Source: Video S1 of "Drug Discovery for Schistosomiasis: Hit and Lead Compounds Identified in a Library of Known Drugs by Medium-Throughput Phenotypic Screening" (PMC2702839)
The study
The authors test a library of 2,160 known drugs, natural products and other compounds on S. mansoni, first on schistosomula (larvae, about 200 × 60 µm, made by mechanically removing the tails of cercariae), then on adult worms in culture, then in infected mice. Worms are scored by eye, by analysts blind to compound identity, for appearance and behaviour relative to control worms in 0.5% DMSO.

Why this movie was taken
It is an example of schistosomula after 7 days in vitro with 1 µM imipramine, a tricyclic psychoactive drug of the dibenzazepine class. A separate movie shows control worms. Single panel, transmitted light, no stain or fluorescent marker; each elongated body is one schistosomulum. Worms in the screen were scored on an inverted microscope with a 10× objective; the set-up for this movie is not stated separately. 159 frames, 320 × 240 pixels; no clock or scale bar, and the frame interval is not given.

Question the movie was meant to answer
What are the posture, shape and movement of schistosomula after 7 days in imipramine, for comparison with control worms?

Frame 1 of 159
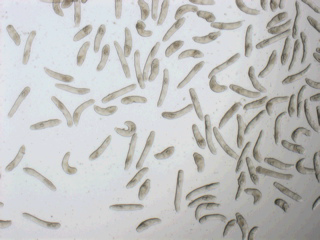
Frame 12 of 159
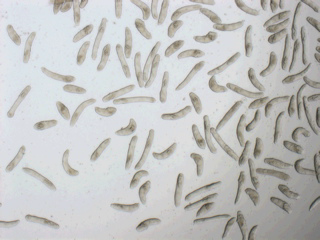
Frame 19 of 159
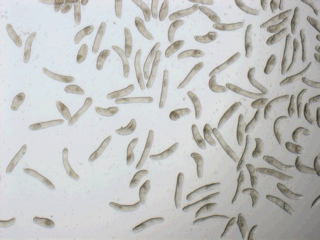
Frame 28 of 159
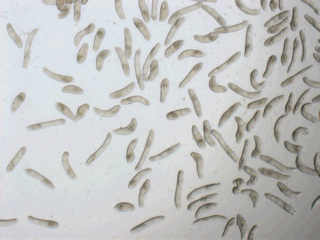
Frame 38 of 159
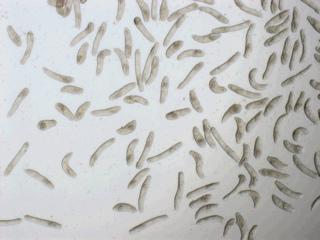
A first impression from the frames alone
Imipramine-treated worms are both longer and much more changeable in shape than control worms. Seen: rods, ovals and crescents keep interconverting throughout, outlines stay continuous, and no general paralysis appears. Earlier measurements gave a median length-to-width ratio of 3.3 against 2.2 and length swings of about 36% against 3% in 30 frames. Established: serotonin excites schistosome movement, larvae lacking a serotonin receptor are sluggish and rounded [PMC3894222], and the reuptake inhibitor paroxetine makes schistosomula hypermotile [PMC7284125]. Inference: prolonged serotonin signalling is plausible, but the movie does not report the target. The unknown frame intervals and single fields weaken the rate comparison.

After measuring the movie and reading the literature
Imipramine larvae are overactive, not clearly longer-bodied
In one movie of parasite larvae kept a week in imipramine, none of 27 well-tracked larvae stayed still, against 17 of 26 tracked in the one control movie; the treated larvae also look longer on average, probably in large part because they keep stretching, and the paper itself already describes the overactivity.

Three things cannot be tested here: true rates, because neither movie has a clock; repeatability, because there is one field per condition; and the drug's target, because nothing was blocked or knocked down.

Young schistosome larvae move by lengthening and shortening (PMC3894222). In the imipramine movie larvae do this throughout. In the control movie most lie curled and nearly still while a few stretch and shorten.

I segmented and tracked solitary larvae. No imipramine track of 27 was quiet over 60 frames, against 17 of 26 control tracks; length peaks appeared in 41 of 53 tracks against 6 of 30. Major-axis swing in 30 frames was 28% against 3.0%. Length/width was 3.62 against 2.21 (34 and 28 worms). Controls curl more, so part of that gap is posture, but midline length is still greater, 32.1 against 27.7 pixels. The shortest length reached shows no detectable difference (24.2 against 23.6), whereas the longest does (42.7 against 29.1). Six active control tracks are as slender (3.92) as active treated tracks (3.57), while other controls are at 1.96. The simplest reading is that treated larvae look longer because they keep moving to full stretch, but six controls chosen by a later cut-off cannot prove it, and one treated track stayed long with little movement.

Could the control just be filmed at shorter intervals? A twelvefold stretch matches typical movement but predicts fastest events four times too slow; a threefold stretch matches fastest events but leaves typical movement four times too fast. Against this, swings over 10 treated and 150 control frames agree up to the 75th percentile. An interval difference may contribute; it does not explain the shape difference in single frames.

The source paper already reports the behaviour. It names Video S1 as its example of 'overactive', contrasts it with Video S2, and maps the side chain required. A later study measured imipramine at 2 h: about 6 against 2 micrometres per second, with fitted median length inside the control range below 8 uM (PMC7752906). Lengthening with overactivity is on record for chlorpromazine (PMC5772060). Only a longer average body at 7 days might be added, and the paper's DMSO still includes many long worms, so this control field may be unusually contracted.

On mechanism, serotonin excess is reasonable: larvae lacking the receptor are slow and round. But phenothiazines share the effect, and the authors raise shared receptors or membrane depolarisation.

Verdict: observation confirmed for this pair of movies; serotonin reading untested; main finding in the source paper. Timed 7-day recordings of several wells, comparing larvae at matched activity, would settle the length question.

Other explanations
1. Different frame intervals explain the rate gap. For: no clock; swings at 10 v 150 frames match up to the 75th percentile. Against: no single stretch factor tried fits both median and fastest events, and shape differs in single frames. If top contraction speed is the same in both (assumption), about 3x could be interval and about 4x of the median remains. Explains the whole rate gap 0.1; some contribution 0.4.
2. Separate drug-induced elongation. For: midline length is greater; one treated track stays long with little movement; chlorpromazine at 5 uM lengthens and overactivates somules (PMC5772060); other drugs elongate them (PMC7284125). Against: no difference found in shortest length, the 6 active controls are as elongated, and imipramine below 8 uM at 2 h left fitted median length within the DMSO range (PMC7752906). 0.25.
3. Unusually contracted or sluggish control well, for instance cooler. For: the DMSO worms of Fig. 2A include many long ones (by eye; static, different field). Against: overactivity was confirmed in the paper's mini-screen. 0.05 for all; 0.35 for part of the size.
4. Mechanism: (a) serotonin excess through transporter block, 0.3. For: serotonin excites larvae and its receptor is needed for elongation (PMC3894222). Against: phenothiazines share the phenotype and side-chain requirement, which does not point specifically to the serotonin transporter (inference). (b) Receptor block, for example of inhibitory cholinergic or other amine receptors, 0.45; PMC7752906 labels imipramine anticholinergic, and acetylcholine causes flaccid paralysis (PMC4055736, abstract). (c) Membrane depolarisation, raised by the authors, 0.25. The movie separates none of these.
5. Segmentation, curling or track-selection artefact. Part of the ellipse gap is posture; treated tracks break more often (53 tracks to 34 worms). 0.05 for the whole.

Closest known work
PMC2702839 (source, opened): same movie, called overactive; no numbers for shape or rate in what I read.
PMC7752906 (opened): nearest quantified result. Confirms imipramine hypermotility at 2 h: rate of length change about 6 um/s at ~1 uM v 2 um/s in DMSO, frequency 0.36 v 0.21 Hz, EC50 100 nM, fitted median length not outside the DMSO range below 8 uM. Same drug, dose and kind of motion; differs in time (2 h v 7 d).
LEFT AS NEW: only a longer average body at 7 d, in 34 v 28 worms from one field each.
PMC5772060 (opened): 5 uM chlorpromazine caused somule lengthening and overactivity at 48 h. Same pair of traits, related tricyclic, different drug and dose.
PMC7284125 (opened): paroxetine, vortioxetine and chlorprothixene cause strong hypermotility; 14% of drugs elongated somules; authors say the paroxetine effect may correspond to serotonin excess. Searching for imipramine returned no text passage.
PMC3894222 (opened): serotonin receptor knockdown gives slow, round larvae unable to elongate, so activity and elongation go together. It cites serotonin-transporter RNAi work (Patocka and Ribeiro 2013), which I did not read.
PMC2746412 (transporter pharmacology): could not be opened.
PMC4055736: abstract only.

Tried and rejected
Raw frame differencing agrees in direction but includes compression noise and edge effects. Background specks were tried as an independent clock: small-scale background correlation falls to 0.75 over 128 frames in imipramine and 0.94 in control, but the unmasked area includes worm edges and stirring by worms, so it does not give frame interval. Skeleton length is noisy in the control, and straightness above 1 in some worms shows its error, so rates rest on major axis. A single time-stretch was tested: 3-frame displacements fit none of the factors tried, but window swings fit roughly up to the 75th percentile. Fig. 2A DMSO worms were inspected by eye only, as many touch or leave the frame. Searches for serotonin-transporter knockdown in schistosomes did not return that paper.

